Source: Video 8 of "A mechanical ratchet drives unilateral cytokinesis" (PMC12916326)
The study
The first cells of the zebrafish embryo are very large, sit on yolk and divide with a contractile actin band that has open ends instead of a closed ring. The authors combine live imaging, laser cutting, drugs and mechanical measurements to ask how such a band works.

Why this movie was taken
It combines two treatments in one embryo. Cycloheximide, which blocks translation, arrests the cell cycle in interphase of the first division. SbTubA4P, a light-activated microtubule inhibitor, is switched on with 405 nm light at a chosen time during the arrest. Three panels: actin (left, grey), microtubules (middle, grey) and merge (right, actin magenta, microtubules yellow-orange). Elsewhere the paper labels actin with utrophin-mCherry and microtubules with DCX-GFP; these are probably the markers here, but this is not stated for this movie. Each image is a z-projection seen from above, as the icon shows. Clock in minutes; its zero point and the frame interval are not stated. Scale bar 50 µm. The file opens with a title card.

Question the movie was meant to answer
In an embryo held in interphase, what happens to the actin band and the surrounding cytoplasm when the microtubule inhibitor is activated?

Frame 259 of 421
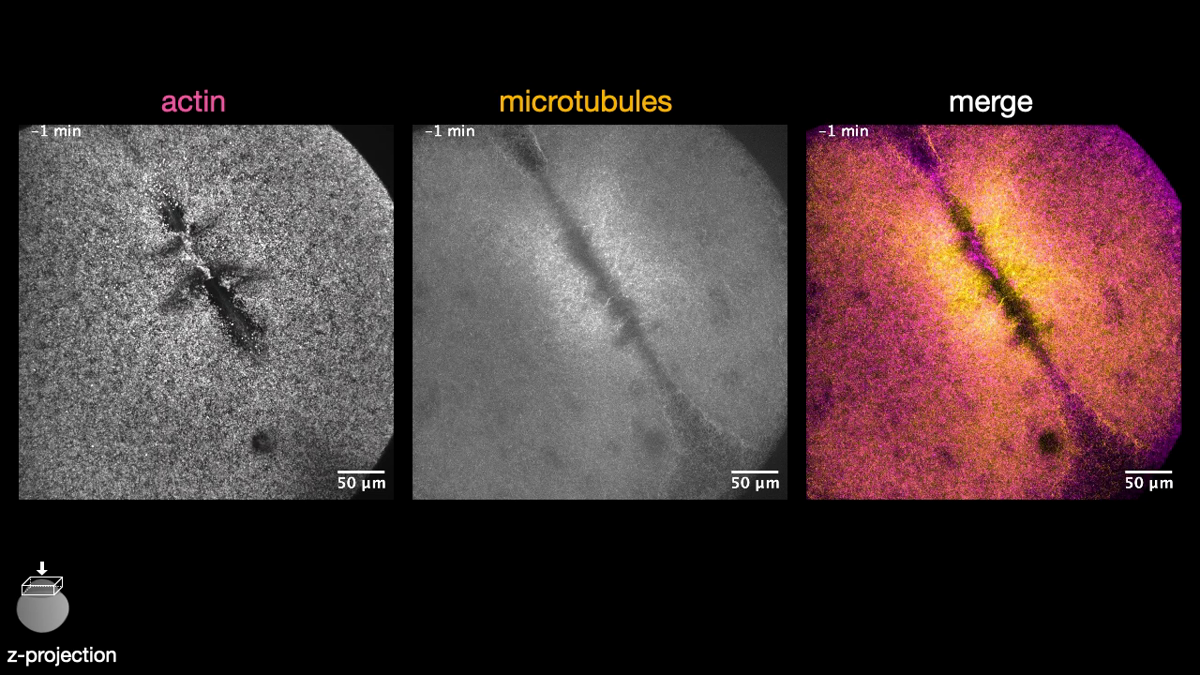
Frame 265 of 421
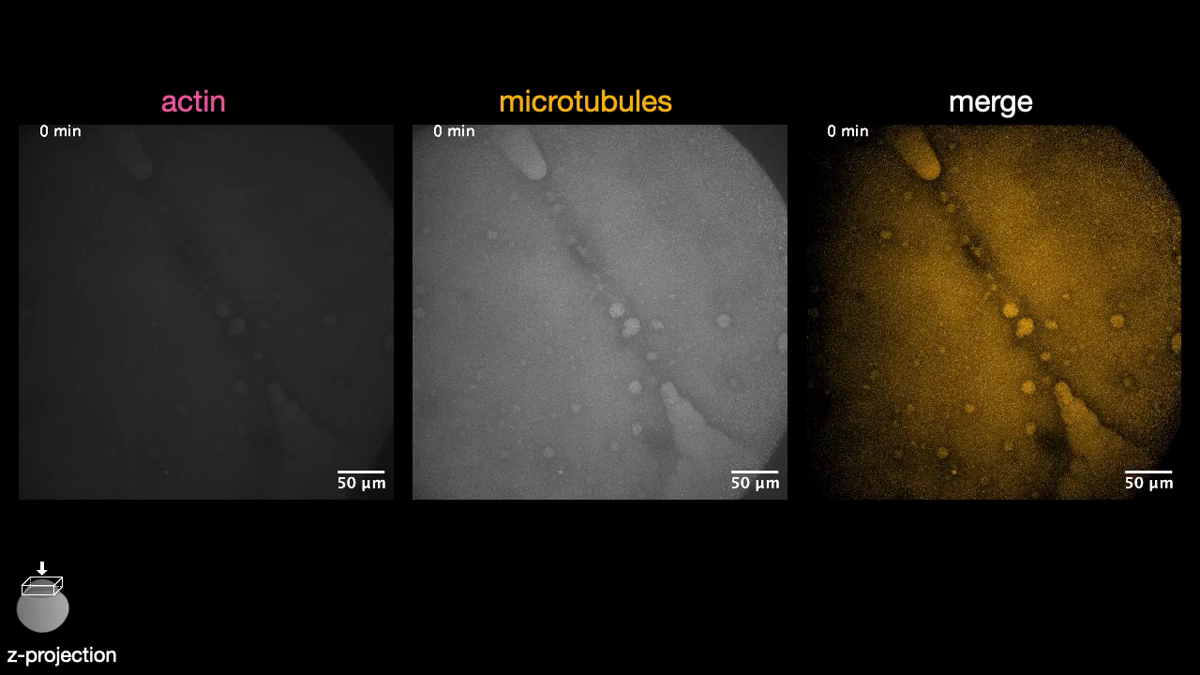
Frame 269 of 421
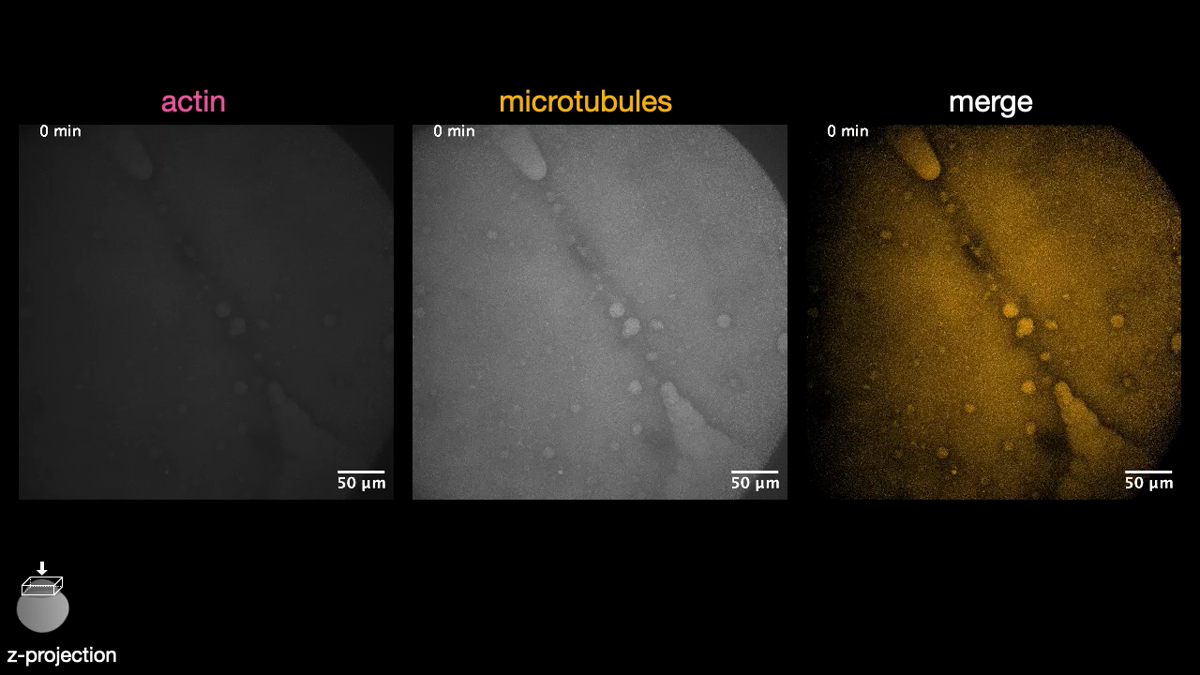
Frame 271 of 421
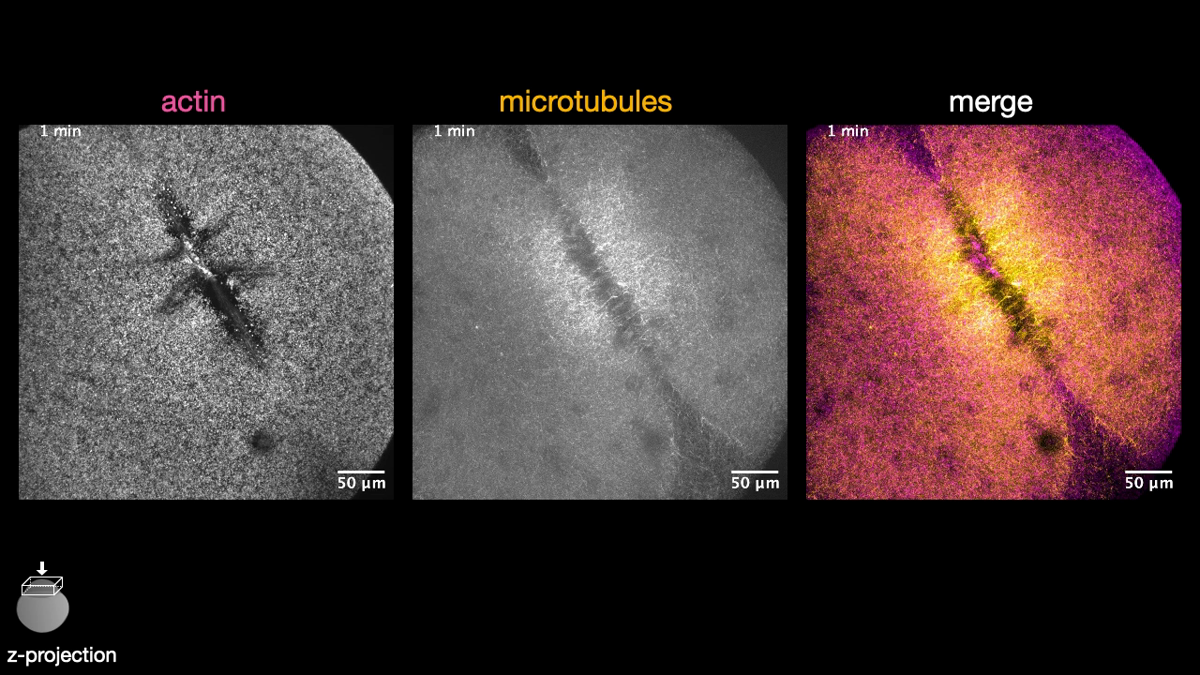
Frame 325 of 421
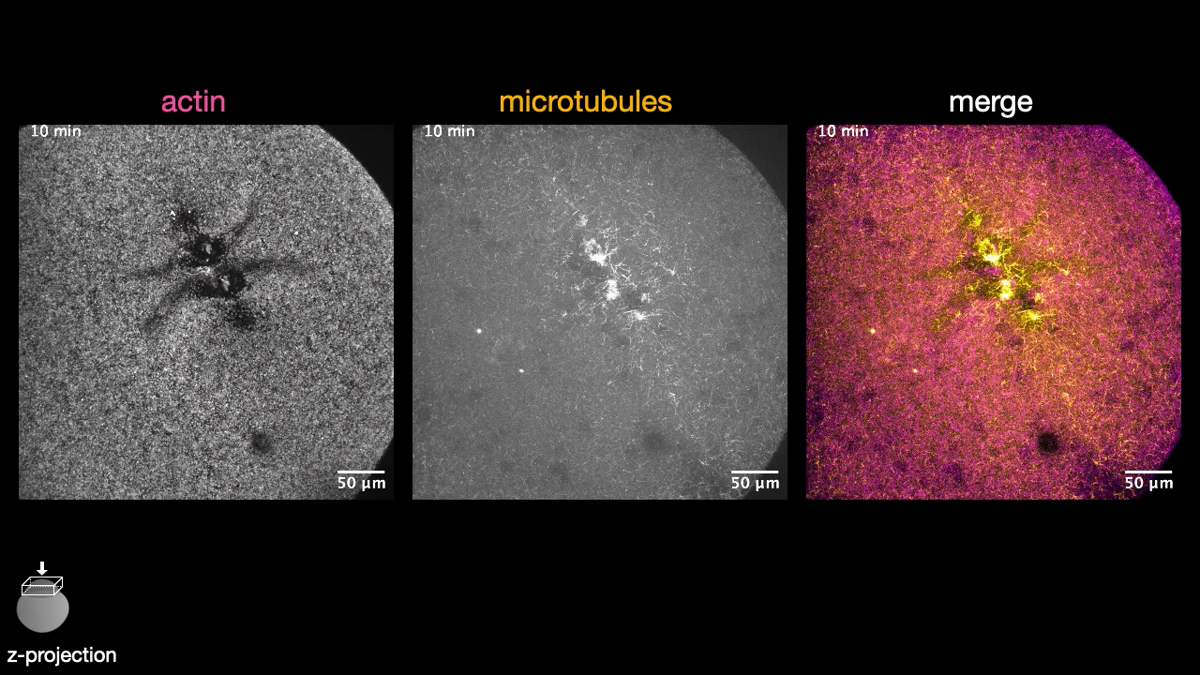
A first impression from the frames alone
The furrow groove first lengthens outward after inhibitor activation, then collapses toward the middle. Seen: the actin-poor groove is longer at 1 min than at -1 min and stays long at 4 min. It then shortens to a compact pocket by 19 min, while the clefts refill. Established (paper's comparison movie, per summary): the band shortens from its ends to a clump when microtubules are inhibited in a normal division. Inference: two mechanical steps may occur. The ends lose their hold and recoil or unzip the closed surface seam, then contraction that no longer has anchorage gathers the remnant inward. This would separate loss of anchorage from loss of contractility. Reopening of the seam because the underlying cytoplasm rises is an alternative.

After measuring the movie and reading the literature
One furrow end briefly reopens before collapse
In one fish egg held in interphase, switching on a microtubule inhibitor made one end of the visible furrow reach about 15 micrometres further out for a few minutes before the furrow shrank to a pocket, which resembles the known "deepen, then collapse" response seen from above.

The tests that would settle this, a light-only control, furrow depth in the same embryo and myosin inhibition, are not available in these files. What follows is one embryo seen from above at one-minute intervals.

In that embryo, held in interphase, the furrow had been closing from its ends for half an hour. The first reader noticed that the actin-poor groove became longer after the microtubule inhibitor was activated, then collapsed. The collapse is plain. The lengthening is solid at one of the two ends. The lower end sat at 88-90 px from centre for eight minutes, reached 104 px by 2 min and fell to 64 px by 11 min, in nine of nine measurement settings. The upper end moved outward in seven of nine settings, by little more than their spread. A dark body elsewhere did not shift, so this is not sideways drift; a change of focus is not excluded.

Much of the rest was already under way. The upper pocket had been opening since about -7 min, and total dark area followed its pre-light trend until 3 min, exceeding it clearly only at 5-6 min. The groove did not widen while it lengthened. The stretch that reopened at the lower end had closed only minutes earlier, and it reopened as the cleft at the opposite end refilled between 1 and 4 min.

The proposed sequence, band ends recoiling outward and contraction following, is not supported. The moving feature is the edge of a dark groove. In the companion movie of a normal division the groove also extends after activation, as continuing growth, while the bright band ends only move inward. Here the central bright bridge looks shorter from the first minutes, but it is measurable only from 3 min.

The source paper supplies the likeliest frame. In four arrested embryos activation sped ingression, then reversed it (Supplementary Fig. 6b,c), a transient the authors had predicted, and Video 13 shows it from the side. A deepening furrow with cytoplasm leaving its ends could look longer from above. That link is inference, and lengthening without widening fits passive parting about as well. The paper's text on this movie mentions only return flow and prompt collapse; Fig. 3b skips these minutes, and Fig. 2d shows a longer groove at 3 min in normal division without comment.

What remains new is small: one furrow end parting again for a few minutes. Closure is not fixed even without the drug, since the cycloheximide-only embryo partly reopens late.

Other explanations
1. Passive parting as cytoplasm flows back, without extra contraction: about 30%. For: cleft refilling coincides; lengthening without widening at 1-3 min fits it better than deepening. Against: other embryos ingress faster under the same treatment (Supplementary Fig. 6b,c).
2. Outward recoil or unzipping of band ends after loss of anchorage (first reader): about 10%. For: abrupt onset. Against: what moves is a dark groove edge, not a visible band end; in Video 4 bright band ends move inward only; by eye the central bright bridge shortens through 1-6 min here (a check picture). The automatic bridge length is usable only from 3 min (27, 19, 17, 16 px at 3-6 min), so simultaneous shortening at 1-2 min is not measured.
3. Optical or 405 nm effect, including a focus change: about 10%. For: no light-only control, exposure gap at the key moment. Against: in-plane landmark fixed, measure flank-normalised, effect grows to 2-3 min. An axial focus shift is not excluded.
4. Continuation of pre-light reopening: explains the upper pocket and dark area to 3 min, but not the lower end.

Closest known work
Nearest: PMC12916326 (source, opened). Same treatment and same two-phase response, in depth from the side (n = 4 arrested embryos). Different and left as new: one groove end re-parting lengthwise for a few minutes, 1 embryo, 1 of 2 ends.
PMC13640693 (opened, passages): local fluidisation at the midplane in frog extract; the passages read did not describe furrow reopening after microtubule loss.
PMC2686166 (opened, passages): zebrafish Aurora B mutants lack distal furrow structures; distal furrow depends on asters, but no acute removal.
PMC12979205 and PMC11304547: search result only, not opened; background.

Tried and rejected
Patch-correlation velocimetry failed across activation: 0 of 99 actin patches reliable afterwards, against 10 of 99 before, so surface motion is unmeasured rather than absent. Seam and bridge thresholds jump between structures before 3 min. Inner edge of the upper pocket (-48 px at 1 min to -18 at 5) partly reflects dark gaps merging. Video 6 largest-dark-region output covers non-furrow regions and was not used. My earlier claim that the groove widens as it lengthens was dropped after the trend test.

